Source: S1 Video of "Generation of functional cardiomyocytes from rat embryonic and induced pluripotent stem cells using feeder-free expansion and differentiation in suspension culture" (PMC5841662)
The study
The authors compare rat embryonic stem cells (rESCs, Dark Agouti, female) with rat induced pluripotent stem cells (riPSCs, Fischer 344, male, reprogrammed from adipose-derived mesenchymal stem cells). They test ways to expand them and to direct them towards heart muscle cells through embryoid bodies (EBs, cell aggregates).

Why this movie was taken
It documents living EBs of both cell types on day 14 of differentiation. Two panels with printed labels: left, rESC EBs d14; right, riPSC EBs d14. Greyscale transmitted light, no fluorescent marker. The text cites the movie with the scaled-up protocol: aggregates formed for 48 h in agarose microwells (2,000 or 3,000 cells each), then cultured in serum-based medium with 100 µM ascorbic acid-2-phosphate on an orbital shaker. The starting cell number for these EBs, and whether exactly this protocol was used, are not stated for the movie. Scale bars 500 µm in both panels. Frame interval and real duration are not given.

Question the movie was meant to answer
What do day 14 EBs from the two cell types look like, and what activity, if any, do they show without stimulation?

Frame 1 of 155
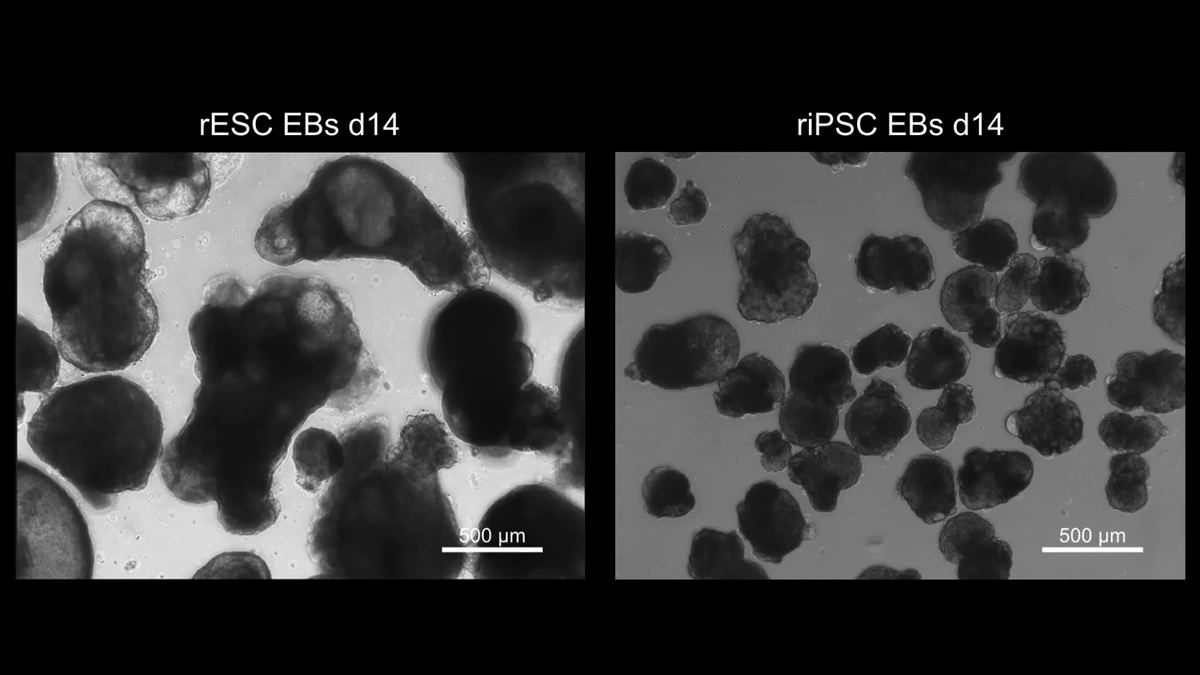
Embryoid bodies are aggregates in which pluripotent cells, released from self-renewal, differentiate into mixed derivatives of the germ layers, loosely echoing the early embryo. In other EB systems, some mesoderm becomes immature cardiomyocytes. These fire spontaneously through pacemaker currents and calcium cycling, spread the excitation through gap junctions and shorten their sarcomeres, tugging on the non-muscle tissue around them. Ascorbic acid, if used here, is known to favour cardiac differentiation, partly through collagen synthesis. The movie asks whether day 14 EBs of either origin move without stimulation; rhythmic, localised deformation would point to working heart muscle.

The rESC EBs have grown into large, lobed bodies, many over 500 µm and the biggest fully visible one roughly 1.3–1.4 mm long, while most riPSC EBs are compact and about 200–400 µm across. Thick, densely packed tissue blocks light in the cores. Paler, thin-walled regions in several rESC EBs are probably fluid-filled cysts, often lined by endoderm-like epithelium in other EBs. Joined lobes suggest fusion of neighbours or uneven outgrowth. The size gap could reflect growth, fusion or starting cell number, so it cannot be credited to cell origin alone. Cell identity is unmarked, and one still frame cannot show beating.

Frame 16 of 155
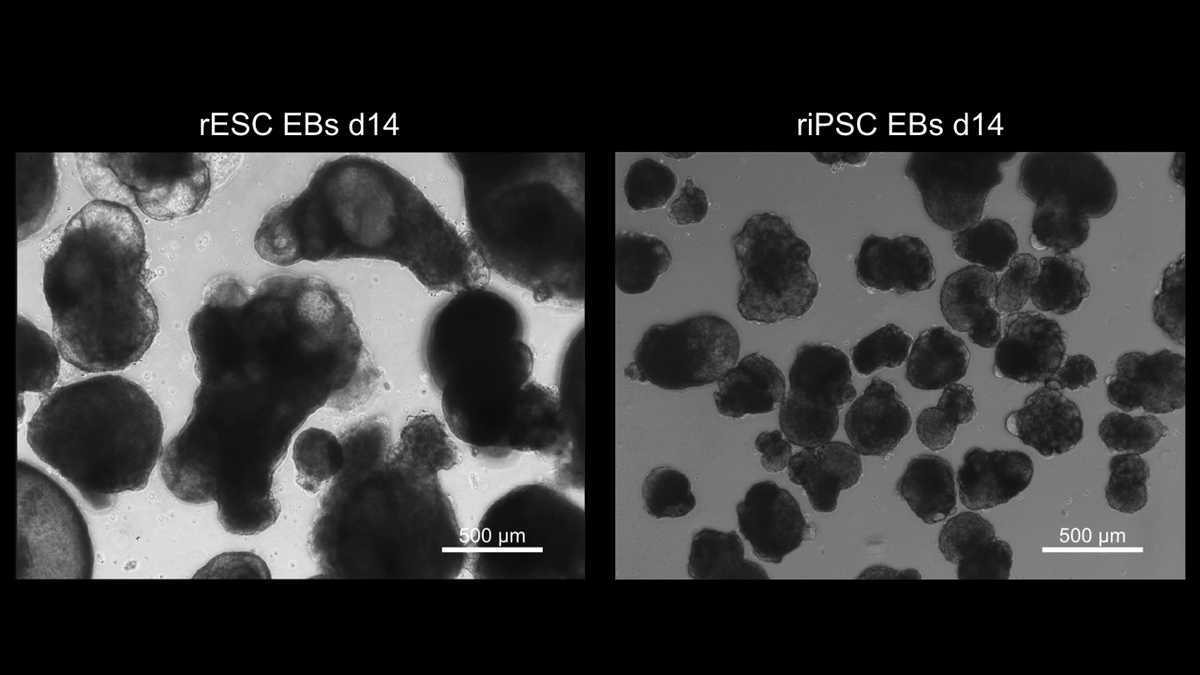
EBs of both origins are already moving by themselves, by a few micrometres at a time. The lower rESC EB starts the movie displaced: from frame 6 to frame 12 its knobbly outgrowth slides back about 4 µm toward the main body and then rests, as tissue would when muscle beneath it relaxes. At frame 16 the dense, edge-cut rESC EB bulges about 4 µm toward the arched EB, carrying the arch with it. Among the riPSC EBs, the isolated dense two-lobed one settles back by about frame 5, and at frame 11 the small budded EB and a dense EB at the field edge each shift by 2–3 µm.

These movements belong to single EBs or touching groups while their neighbours stay within a few tenths of a micrometre, so medium flow or drift of the field does not explain them. Spontaneous twitching of cardiomyocytes, which shorten as calcium rises and release as it is cleared, is the likeliest cause. Each movement has been seen only once so far; regular repetition from the same site would separate beating from settling.

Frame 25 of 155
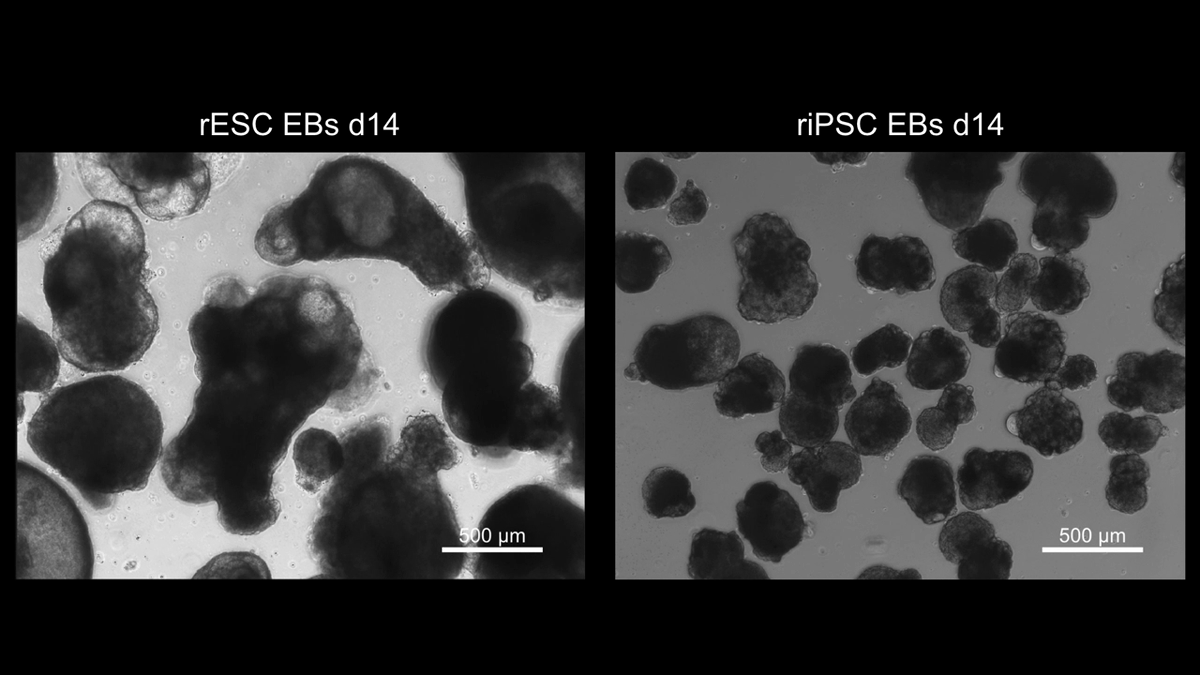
The dense, edge-cut rESC EB completes a contraction and passes its force to the EBs touching it. Its flank holds about 4 µm out toward the arched EB from frame 16, falls back in part at frame 22 and is near rest by frame 25. The arch, its frayed contact and the nearest wall of the multilobed dense EB travel 1.5–2 µm with it and return together. Because the arch shifts almost as one piece, without bending much, it is probably being pushed passively through the contact, with the muscle in the edge-cut EB.

The riPSC EBs are active on their own schedules. The small budded EB and the dense EB at the field edge recoil at frame 18, an oval EB with a small clear blister jumps nearly 3 µm at frame 21, and at frame 24 another shifts by about 2 µm. Quick displacement, a short hold and full recoil fit a twitch followed by calcium clearance better than settling. At frame 25 the granular patch and side flap of the large lobed rESC EB also move about 3 µm, opening a separate event.

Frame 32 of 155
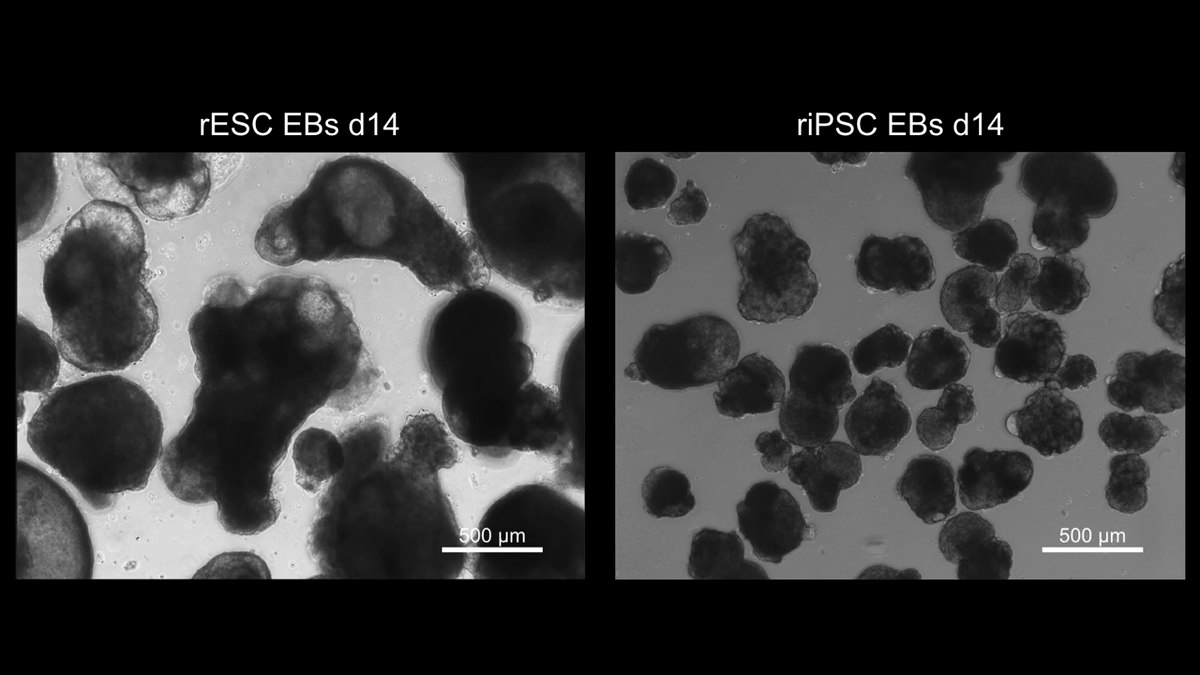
The large lobed rESC EB twitches, and as it relaxes the lower rESC EB starts its own contraction. The lobed body's granular patch and thin side flap are displaced about 3 µm from frame 25 and recoil at frame 29, while its far end hardly moves. A limited contractile patch near that flank would give this pattern, dragging the softer attached tissue.

At frame 32 the lower EB's knobbly outgrowth jumps about 4 µm outward, away from the main body. The blunt lobe and the body's flanks shift 2–3 µm sideways, so the cleft between lobe and outgrowth widens. The outgrowth was displaced the same way when the movie opened, so this is a second event at the same site. The waisted rESC EB also shifts by 1–2 µm at frame 32.

Among the riPSC EBs, the lower lobe of a large joined pair moves about 3 µm at frame 28, and a small isolated round EB and the dense one at the field edge move at frame 31. Staggered starts in separate EBs suggest that each has its own pacemaker.

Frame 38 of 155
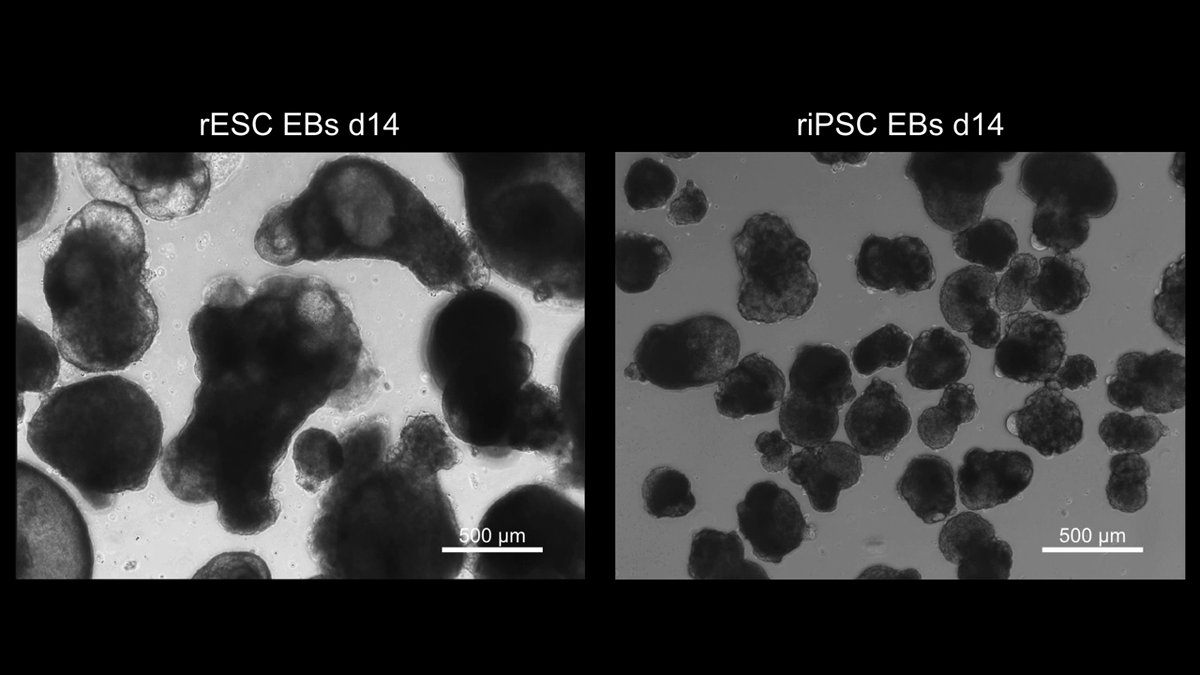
The lower rESC EB completes a contraction and relaxation. Its knobbly outgrowth, displaced about 4 µm outward from frame 32, is roughly halfway back at frame 35 and near its resting place at frame 38. The blunt lobe lags: it is still moving away at frame 35, when the outgrowth is already returning, and recoils at frame 38. This order could mean that excitation or strain crosses the body, or simply that the lobe's heavier, softer tissue follows later. The recoil fits cardiomyocytes clearing calcium so that cross-bridges release and stretched non-muscle tissue pulls back.

The waisted rESC EB has also returned by frame 35. At frame 38 the dense, edge-cut EB pushes the arched EB again, in the same direction and by the same few micrometres as 22 frames earlier, which favours a beat over rocking.

The riPSC EBs move too: the small round EB and the one at the field edge recoil at frame 34, and a small snowman-shaped EB jumps about 4 µm at frame 37. Rhythms therefore differ between EBs of both origins.

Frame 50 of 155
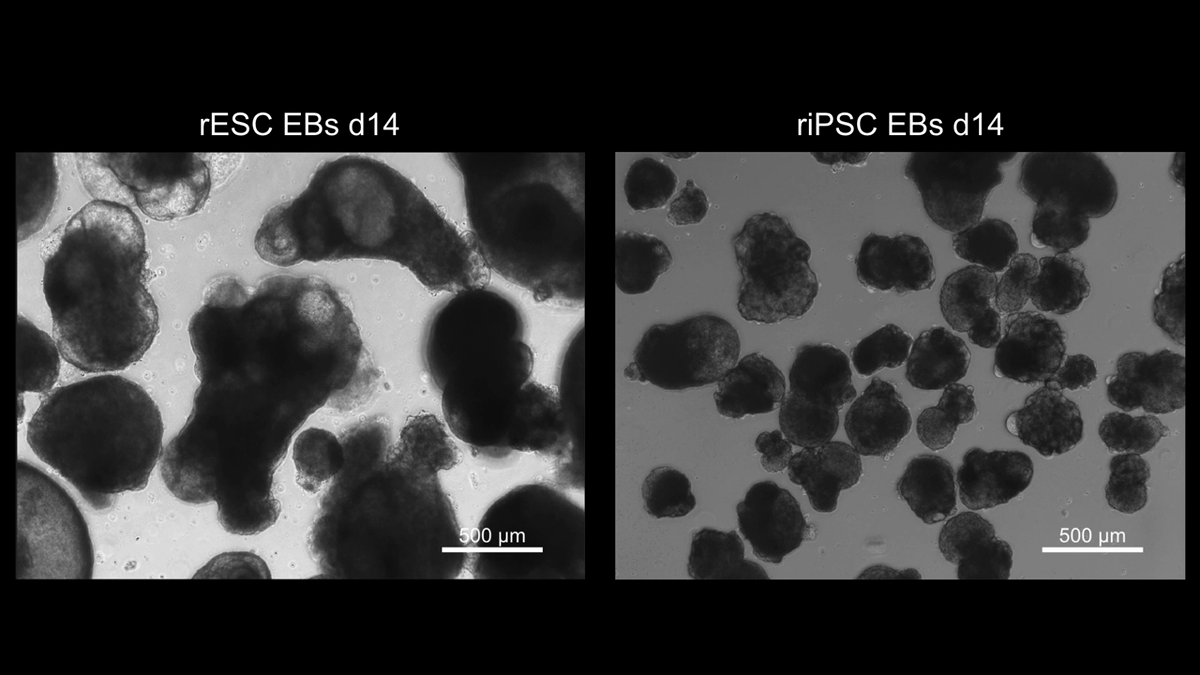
The dense, edge-cut rESC EB beats a second time. It holds the arched EB and the top of the multilobed dense EB 1.5–2 µm out of place from frame 38 and lets them return between frames 42 and 45. The arch again moves without much bending, as a passive load pressed at its frayed contact would. Meanwhile the lower rESC EB rests, its outgrowth creeping back only slightly, and the large lobed EB and its thin flap stay still. Neighbours a few hundred micrometres apart are therefore in opposite phases, so their muscle is not sharing one pacemaker.

The riPSC EBs beat as well. The snowman-shaped EB relaxes at frames 41–44, the small budded EB twitches at frames 41–43, 30 frames after its first, and the isolated dense two-lobed EB is carried about 4 µm from frame 47. The budded EB's recurrence at one site, in one direction, makes spontaneous muscle activity the best reading for riPSC EBs too. Which cells contract is not shown, because none is marked.

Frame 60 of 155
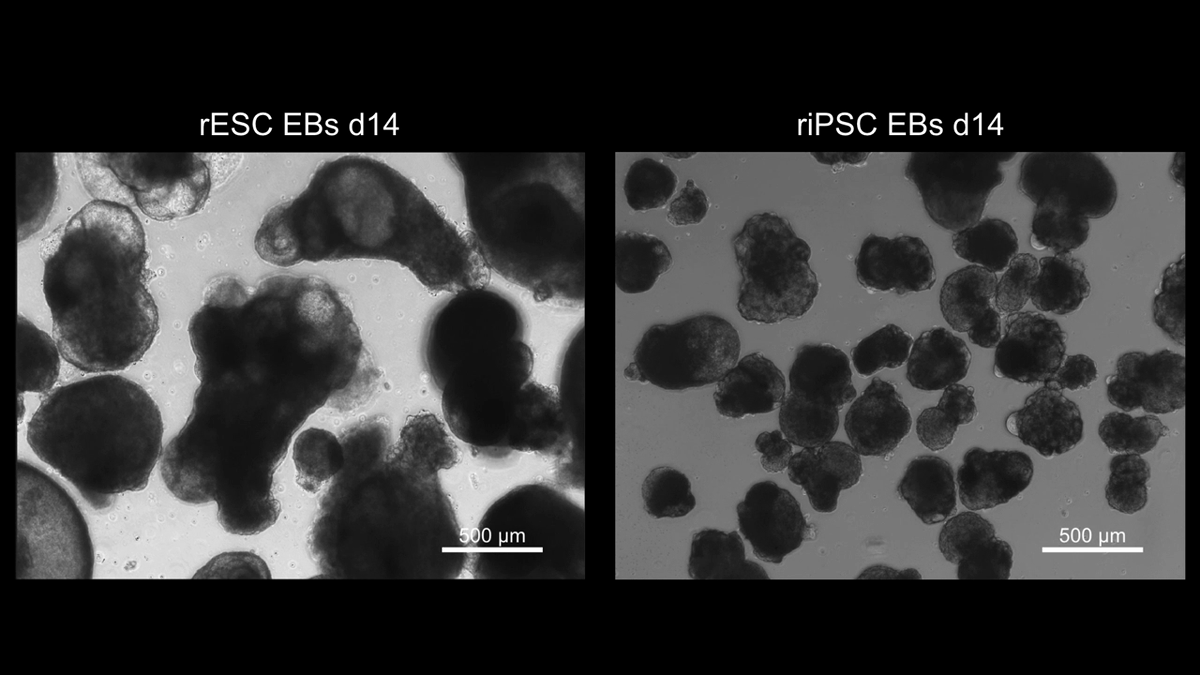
The lower rESC EB contracts again. At frame 58 its knobbly outgrowth moves about 3 µm outward, 26 frames after the last such jump, in the same direction. That repetition argues for a regular contractile source rather than settling of a loose lobe.

Several riPSC EBs beat in this interval. The isolated dense two-lobed EB, displaced about 4 µm, recoils at frames 54–57. The small isolated round EB moves at frames 57–59, 26 frames after its previous twitch, and the dense EB at the field edge moves at frames 50–53, 19 frames after its last. At frame 60 the oval EB with a small clear blister starts again, 39 frames after its first movement. In the crowded part of the group, two touching EBs shift together at frames 54–57 and do not return fully, so contractions there may be nudging neighbours along.

The kidney-shaped riPSC EB and the knobbly one with the large clear blister hardly move, so stillness in one EB says little about the next. Each active EB keeps its own interval, as expected of separate pacemakers that are not electrically joined.

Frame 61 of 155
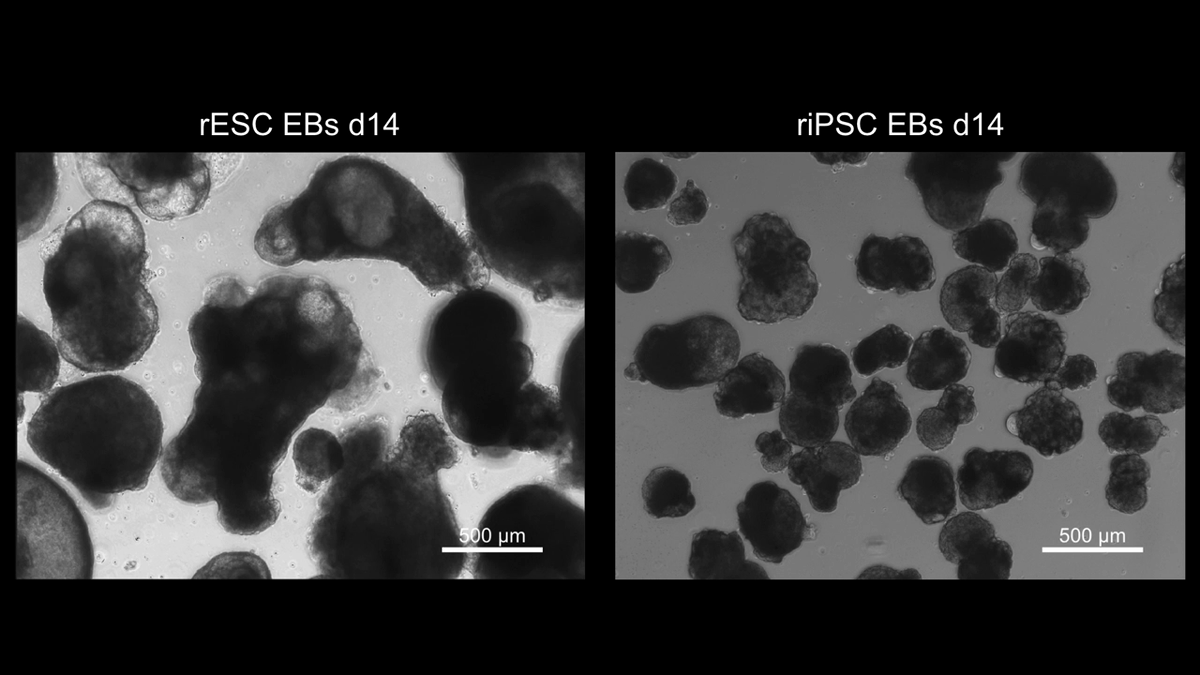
Two rESC EBs contract within this single-frame step. The flank of the dense, edge-cut EB moves about 4 µm toward the arched EB, pushing it and its blister-like contact some 2 µm along; this is its third such thrust, 23 frames after the second. At the same moment the main body and blunt lobe of the lower EB shift 2–3 µm sideways. Its outgrowth had already jumped three frames earlier, so in this beat the outgrowth leads and the body follows, perhaps because the contractile tissue lies near the outgrowth's base.

The coincidence of the two EBs is probably chance: their earlier beats fell at different times, and they are not in contact. A full displacement inside one step shows that shortening is fast compared with the frame spacing, although the real speed is unknown. No riPSC EB starts a new movement in this step; some that moved just before, such as the oval EB with a small blister, stay displaced, as muscle still holding tension would keep them.

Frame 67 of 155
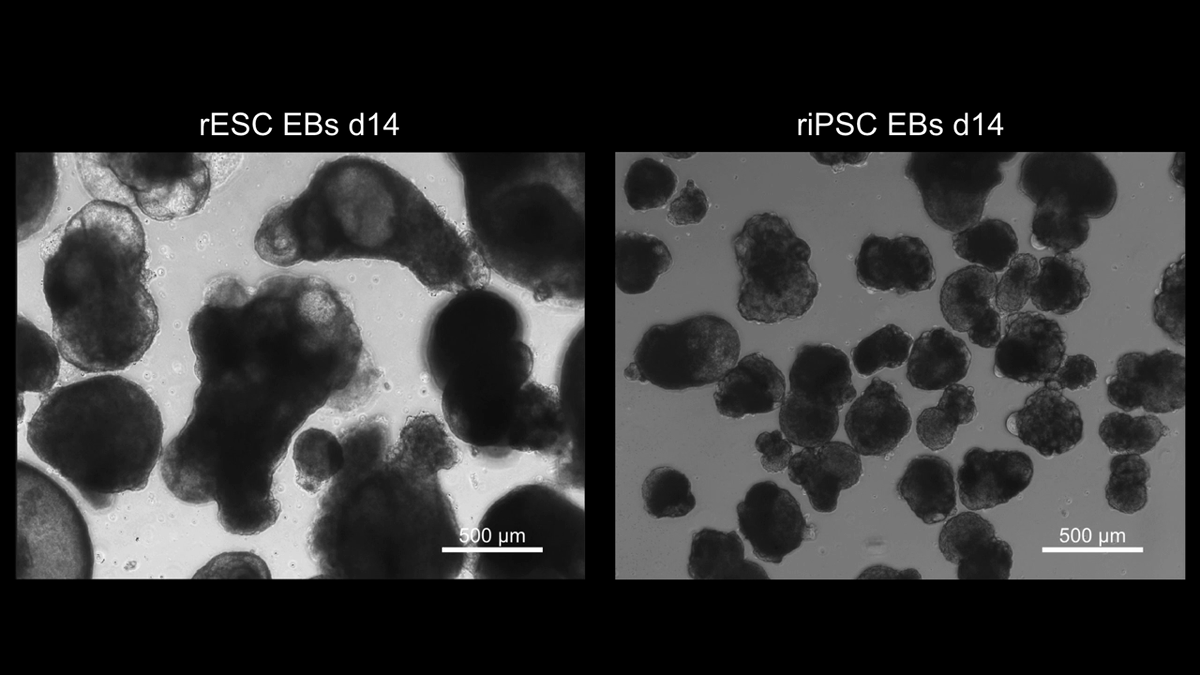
Three rESC EBs are at different stages of beating. The lower EB relaxes: its outgrowth, main body and blunt lobe slide back at frame 64, with the lobe still incomplete. The dense, edge-cut EB lets the arched EB fall back partway at the same frame. As these two release, the large lobed EB contracts, and its granular patch and thin side flap are carried about 2–3 µm from frames 61–64, 39 frames after they last moved. Each EB repeats its own direction and interval, so the shared medium or a bump to the dish is not driving them.

The riPSC EBs show the same independence. The oval EB with a small blister begins to recoil at frame 64 and is nearly back by frame 67, just as the dense EB at the field edge starts a new twitch. Separate EBs lack gap junctions between them, so each would follow its own pacemaker cells; only those pressed together can exchange force. Displacement stays near 1% of body size, as expected if a limited amount of muscle works against much non-muscle tissue.

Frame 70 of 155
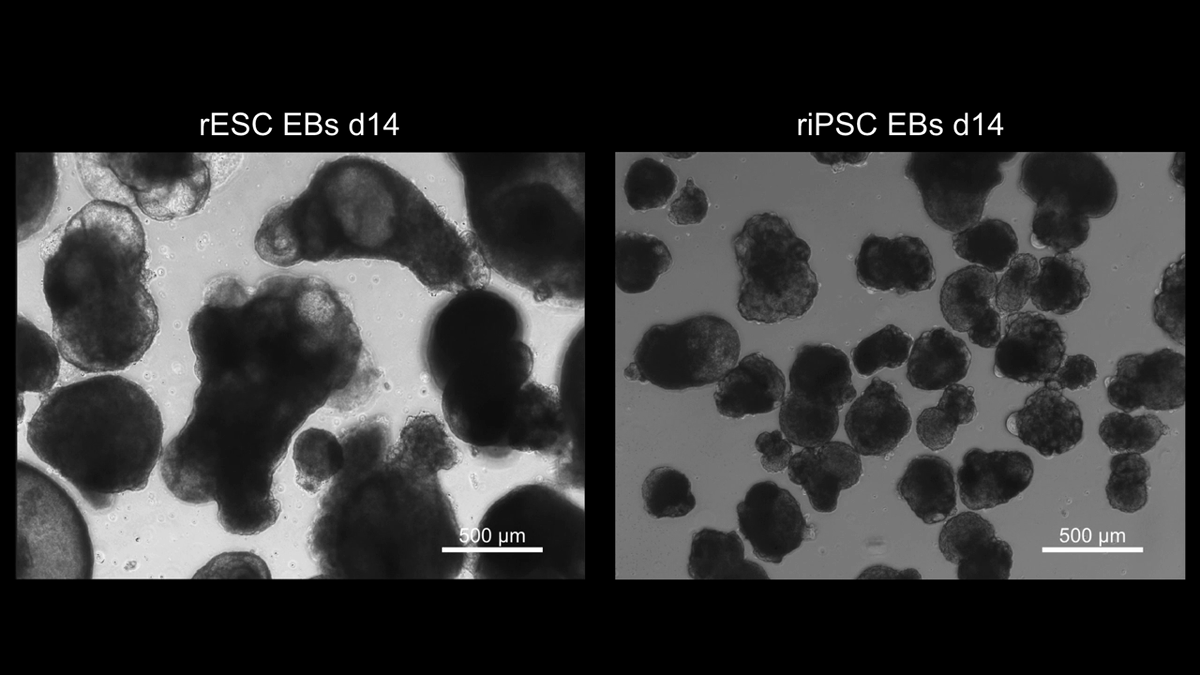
The rESC EBs finish relaxing while a new set of riPSC EBs contracts. At frame 68 the lobed rESC EB's flap recoils by about 2 µm, and the arched EB and the lower EB's blunt lobe complete their return. All three sites are then close to rest, although a single beat has just passed through each.

At frame 70 the small snowman-shaped riPSC EB jumps about 4 µm, 33 frames after its previous twitch, and the EB it nearly touches moves with it. The small budded EB starts at the same frame, 29 frames after its last, and the joined pair moves too. The dense EB at the field edge has just twitched and is relaxing. Regular intervals that differ between EBs point to independent pacemaker tissue in each.

The knobbly riPSC EB keeps its clear blister and its bridge to the EB above undistorted, to within about 0.3 µm. The blister is probably a thin epithelial sheet over fluid and should wobble easily, so this EB contains either no active muscle, resting muscle, or a patch too small or deep to move its surface.

